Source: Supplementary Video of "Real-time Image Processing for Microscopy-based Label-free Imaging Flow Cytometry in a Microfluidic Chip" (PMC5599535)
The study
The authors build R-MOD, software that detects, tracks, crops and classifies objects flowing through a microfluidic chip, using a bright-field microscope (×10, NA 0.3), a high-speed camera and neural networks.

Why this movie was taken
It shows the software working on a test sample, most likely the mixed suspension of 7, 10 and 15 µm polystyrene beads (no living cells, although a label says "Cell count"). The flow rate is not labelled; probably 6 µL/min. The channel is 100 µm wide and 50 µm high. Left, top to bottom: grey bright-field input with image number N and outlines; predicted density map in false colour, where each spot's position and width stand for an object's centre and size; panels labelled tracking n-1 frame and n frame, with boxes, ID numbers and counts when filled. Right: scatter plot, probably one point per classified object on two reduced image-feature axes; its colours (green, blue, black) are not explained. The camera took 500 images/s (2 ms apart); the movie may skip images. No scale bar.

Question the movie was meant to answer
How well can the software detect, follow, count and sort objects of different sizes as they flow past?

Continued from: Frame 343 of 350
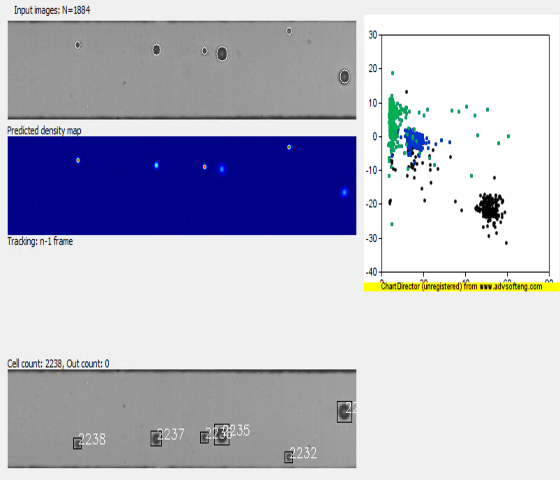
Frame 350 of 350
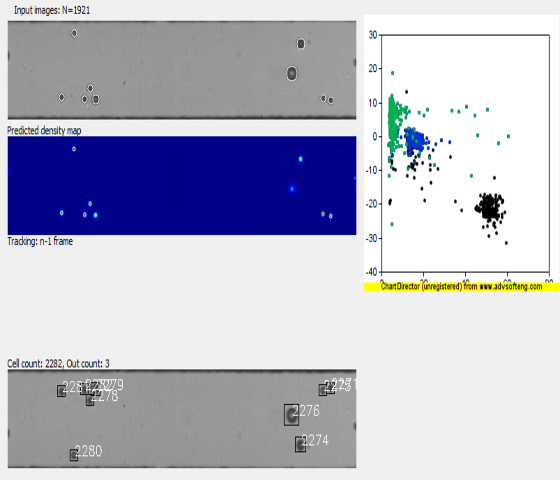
Depth dominates bead speed to the end. Between N=1917 and 1921, small bead 2275 moves about 0.66 of the field and nearly catches 2271, which manages only 0.44 on almost the same lateral path. Likewise 2264 and 2263 start level at N=1905; by N=1909, 2264 leads although 2263 lies on the midline, so 2263 probably rides nearer the floor or ceiling.

Overlap does not always merge two beads into one box: an overlapping pair entering at N=1909 gives joined density peaks but appears to carry two labels, 2267 and 2268, whereas 2146 first covered two beads. At N=1921, clustered beads 2278, 2279, 2281 and 2282 keep separate peaks, while an object just entering is not yet counted.

Delivery stays near average, at 1.2 tracks per image (44 in 37). The plot shows no clear new point although large beads 2235 and 2261 have left; with the 15 µm core this full, their points are probably hidden beneath others. The three main groups hold their places, consistent with rigid beads of fixed size.

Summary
The system is most likely a mixture of rigid polystyrene beads carried by laminar flow through a narrow channel, with no living cells. Each bead's speed depends on its distance from all four walls. From N=2 to N=1921 (about 3.8 s if N counts every image), the software assigned 2282 tracks, about 1.2 per image. Arrivals swung from one bead in view (N=1098) to seventeen (N=1459, 1722), close to what random spacing predicts, with no sign of clogging. Beads held their lateral paths but overtook one another throughout: 437 passed 436 (N=377–381), and 2275 nearly caught 2271 on almost the same path (N=1917–1921), pointing to a depth difference. Sorting output appeared by N=6. Three groups, probably 7, 10 and 15 µm, filled and held their places to the end, while sparse outliers and bridging points accumulated. Axis changes, not bead changes, made the groups appear to shift; two of them (N=468, 1479) came from single odd points that were withdrawn in the next sampled view.

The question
The movie answers this partly. Detection and following look strong: at N=436 and N=1764 crowded beads had separate density peaks and apparently consecutive IDs, and IDs usually survived overtaking. Overlap is the main weakness, but it does not always cost a count. Beads 669 and 670 merged only after both were numbered (N=590–594), and the partners of 1230 and 2146 were probably counted once the pairs parted. Errors go both ways: one ID, 1573, was shared by two beads (N=1351), while large bead 684 was probably renumbered 688 and counted twice (N=602). The pair under 1964 (N=1671) stays unresolved. Sorting gives a clear probable 15 µm group, with less certainty between the smaller groups (N=340 onward). Early on, while separate points can be seen, that group grows as large beads leave; later its dense core hides most new points. Without a manual count, known bead identities or explained markers, the movie cannot give error rates.

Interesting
1. Beads on similar lateral paths travel at different speeds (2275 and 2271), and the spread depends on size. Near the midline most small beads cover 0.14–0.19 of the field per image, but large ones only 0.15–0.16. Small beads probably ride at many depths, while large ones share a narrower range off mid-depth, perhaps through confinement, settling or inertial lift. Speed could serve as a depth readout. I am fairly confident about depth, less about why large beads agree. Tracking beads with a calibrated defocus pattern or a side view would test it.

2. The small-bead group is narrow along one feature axis but long on the other, and the 15 µm group has a low tail. Uniform beads should vary little, so focus or cropping probably adds spread, which in cells could pass for biological variety. An isolated point that appeared just after two overlapping pairs left (N=936–944) fits poor cropping. Moderate confidence. Compare plot position with speed and sharpness, then repeat with beads focused into one plane.

3. Several joined pairs are chance overlaps: 669 and 670 met inside the field, while 1230/1232, 2146/2148 and the two beads labelled 1573 probably separated. Others could be stuck doublets, which matter when counting cells. Low confidence for those. Follow each pair across the field, then dilute or sonicate: dilution should sharply reduce chance overlaps, while sonication should break true aggregates.

